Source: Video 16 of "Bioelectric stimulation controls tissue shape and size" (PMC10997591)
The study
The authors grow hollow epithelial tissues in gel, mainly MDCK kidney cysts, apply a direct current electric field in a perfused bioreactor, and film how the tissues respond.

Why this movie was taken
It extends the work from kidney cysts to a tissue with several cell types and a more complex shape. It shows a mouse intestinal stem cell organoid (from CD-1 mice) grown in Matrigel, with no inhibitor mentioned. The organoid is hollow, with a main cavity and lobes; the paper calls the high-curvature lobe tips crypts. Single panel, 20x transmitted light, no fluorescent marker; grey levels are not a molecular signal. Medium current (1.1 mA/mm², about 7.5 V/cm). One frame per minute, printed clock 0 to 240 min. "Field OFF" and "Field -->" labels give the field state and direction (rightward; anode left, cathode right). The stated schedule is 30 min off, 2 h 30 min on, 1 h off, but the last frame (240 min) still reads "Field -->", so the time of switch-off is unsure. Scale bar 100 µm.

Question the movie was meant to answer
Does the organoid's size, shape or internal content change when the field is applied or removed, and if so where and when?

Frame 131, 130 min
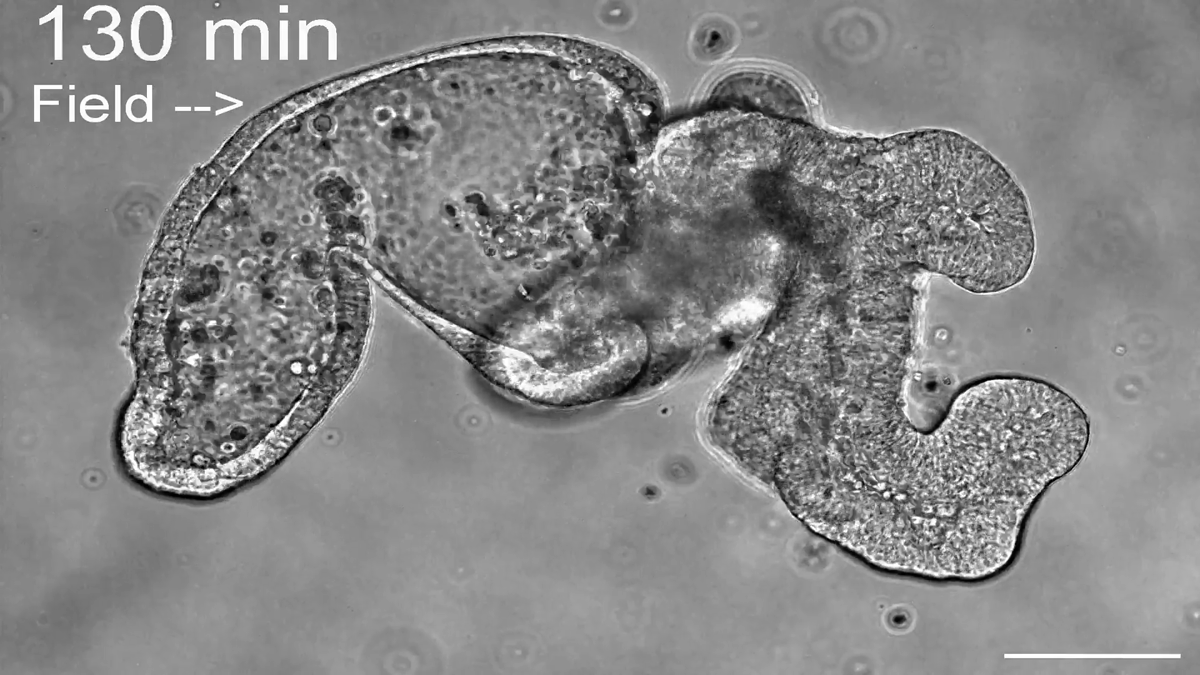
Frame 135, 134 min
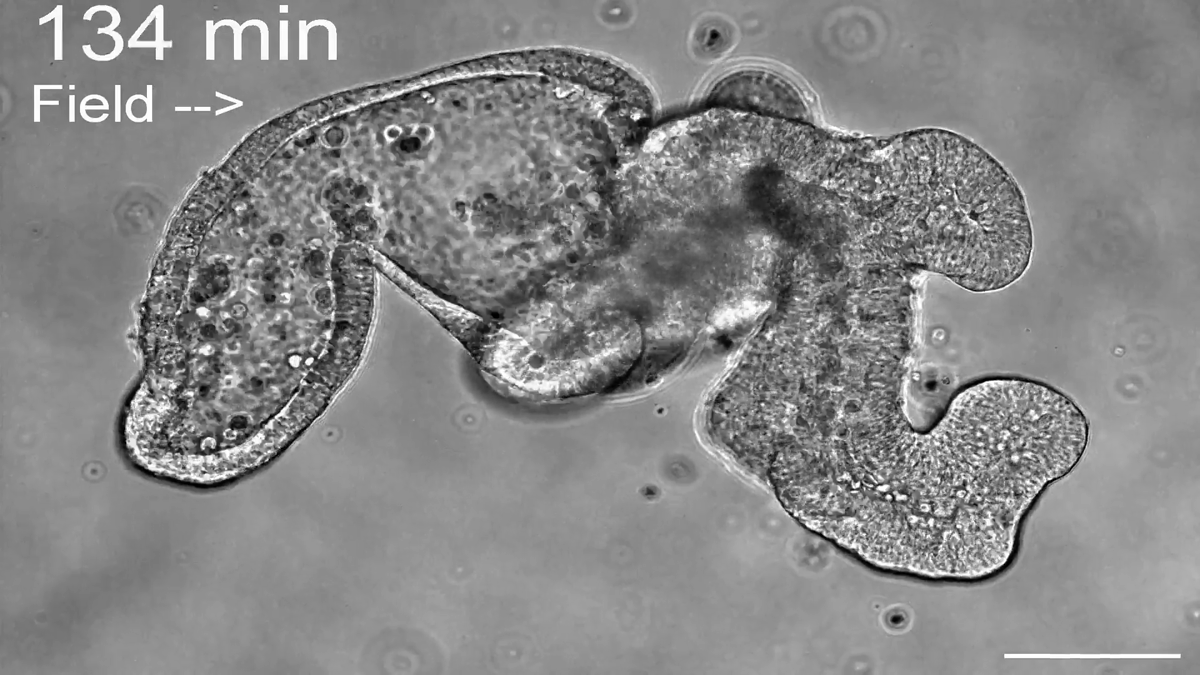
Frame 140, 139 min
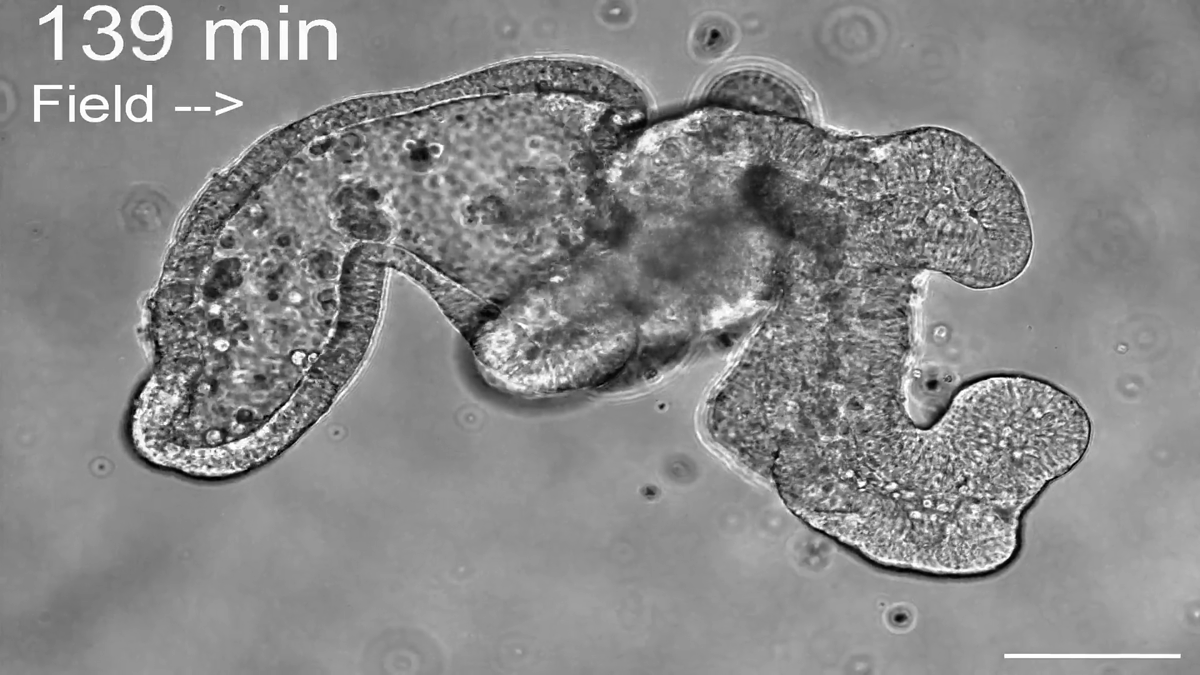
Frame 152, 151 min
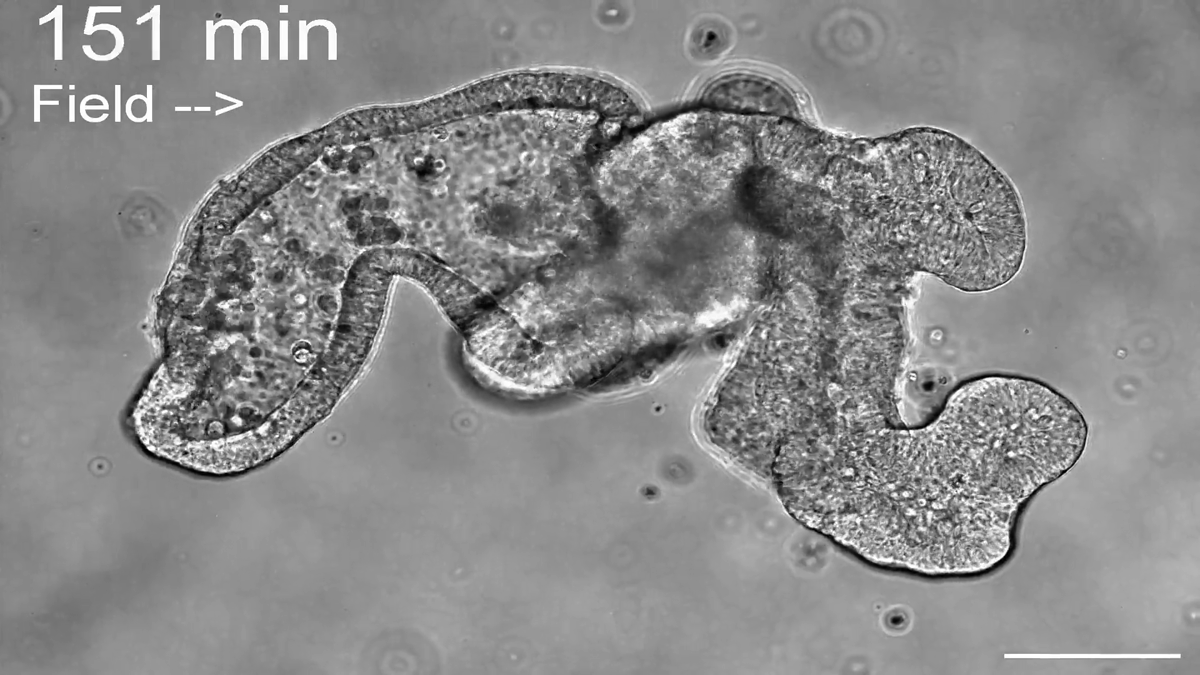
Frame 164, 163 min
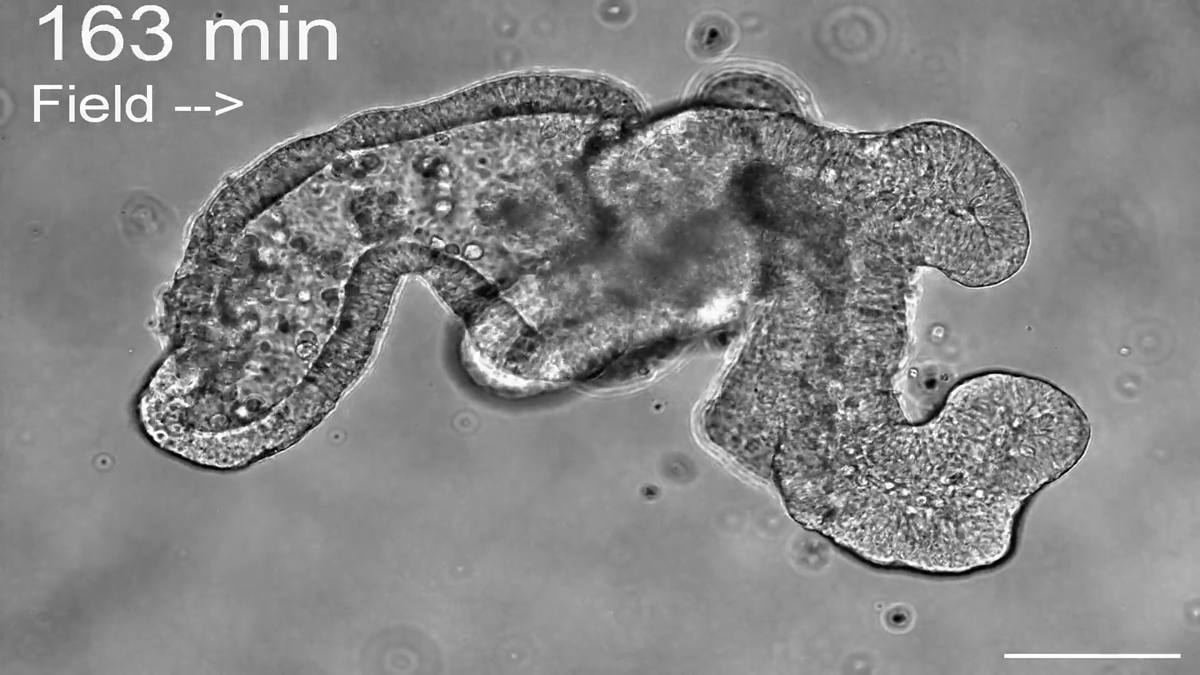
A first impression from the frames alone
Central body and side bud advance toward the anode as the lobe empties and do not return. In the close-ups the bud's anode-facing tip advances by roughly 25 to 30 µm between 130 and 178 min, and a thick rim of cells becomes visible there. The upper body's border, pushed back at peak inflation, advances over the lobe and lies roughly 40 to 45 µm anodal of its 0 min position by the end. This exceeds most nearby gel drift. My notes found no swelling to match the lost fluid, but this region is a candidate recipient. Tilting of an out-of-focus lobe, recoil into freed space, or directed cell movement are alternatives. The distances are rough readings from contact sheets.

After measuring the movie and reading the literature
Body moves back as neighbouring lobe empties
In one gut organoid, the body and bud beside a swollen lobe were pushed aside as it filled and moved back as it emptied, on top of a gel drift that began before the field, and in this single flat view there is no sign that they took up the lost fluid.

In this movie the left lobe of a mouse gut organoid swells to a peak near 130 min and has largely emptied by 178 min. The first reader saw the body and a bud beside it then advance toward the anode and stay there, and proposed them as possible recipients of the lost fluid. Swelling in depth, force and a reversed field cannot be tested from one plane of one organoid.

The advance of the upper body border is real: 22-33 um between 130 and 185 min in 4 of 4 usable rows, against 1-5 um for four gel particles.

It is mainly the reverse of an earlier push. In 9 of 9 tissue windows the motion turns from cathodal to anodal when the lobe starts to empty. In 8 of 9 it follows lobe area step by step; 0 of 4 gel particles do, and the ninth window, the far lower arm, does not. Push and return both fade with distance from the lobe. I read this as passive recoil; elasticity was not measured.

Several measurements limit that reading. In image coordinates 5 of 9 windows come back within 5 px, and the rest overshoot. Relative to the drifting gel, only about 15-80% of the push is recovered in the body, bud and column. So 'does not return' is partly right in the gel frame, but there the residue lies toward the cathode, opposite to the claim. The border also ends about 19 um anodal of its 60 min place while texture beside it is back; reshaping, uncovering or refocusing may explain this.

Drift inflates the net offset: gel right of the body moves 25 um anodally, about 10 um before the field came on, and the border was 10-20 um anodal at 90 min.

The bud is less secure. The lobe wall covers its tip at 118-131 min. Its rim edge then moves 11-13 um relative to gel, but the outer side of the halo does not advance on the one row that traced well, and rim cells sharpen. Part of the change is axial or focal.

No silhouette region grows while the lobe empties (0 of 3), so nothing here supports the recipient idea.

Movie 17 neither repeats nor strongly tests it: its lobe barely swelled, and the body moved cathodally with the gel.

The paper shows inflation, PIV and outlines of swelling in Fig. 6, not this later motion. PMC11999871 covers the general principle that luminal volume deforms this epithelium. What is left is one measured example of an ordinary mechanical consequence, and it scores low.

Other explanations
1. Body/bud received the lobe's fluid: about 8%. Against: 0 of 3 silhouette regions grow from 130 to 186 min (x<440, 33,738 to 21,623 um2; 440-620, 21,496 to 17,973; x>620, 55,939 to 54,089). Fixed image regions, and lobe and body overlap in the middle one. Swelling in depth cannot be tested.
2. Tilt, axial shift or focus change plus uncovering: about 60% as a contributor to the bud signal. For: halo narrows, rim sharpens, the nearby gel particle goes from bright- to dark-centred, and the lobe wall covers the tip at 118-131 min. Against: bud texture also moves laterally, 20 px. Stage focus drift and real axial motion cannot be separated.
3. Gel or stage drift alone: about 5% for the rapid step (gel 2-9 px against 38-58 px), but it supplies a large share of the net 0-240 min offset.
4. Directed cell migration: about 5%. Against: motion follows lobe area in both directions, and the paper describes cathodal migration in MDCK. For: slow anodal motion of the border continues after 185 min. No cells were tracked.
5. Field switch-off: gel motion reverses at frames 180-182 in 2 of 2 organoid movies, which suggests that the field went off near 180 min despite the label. Inference. The lobe had largely emptied by 178 min, so switch-off did not start the body's advance.

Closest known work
PMC10997591 (opened): same movie, inflation and PIV of the inflating lobe; does not follow the neighbours during emptying. 
PMC11999871 (opened passages): nearest other paper. Lumen volume changes alter crypt opening in intestinal organoids, while budded crypts keep their shape under inflation. Same tissue and fluid-pressure logic; differs in using drugs or osmosis, no field, and in measuring crypt opening. 
PMC12164025 (abstract only): on the same bistability. 
Other searches gave nothing closer among titles and openings. 
Left as new: only the measured push and partial return of neighbours around one electrically inflated lobe.

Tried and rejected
My first wording, that the tissue simply returns, was too strong: it holds within 5 px in image coordinates for 5 of 9 windows, and relative to mean gel the return is partial. Tracking texture from frame 1 gave match scores down to 0.09, so tracks were restarted at 60 min; forward-backward error was 0.3-2.2 px in tissue except 'lower' (3.8), and up to 6.7 px for the bud-side gel particle. Ray-based bud edges were too sensitive to halo intensity and clipped; replaced by gel-stabilised rows. Right-arm edge tracing failed on two rows. Spots that move 0 px (485,650; Movie 17 'gel dot') are probably optics or glass dirt and were not used as gel references.

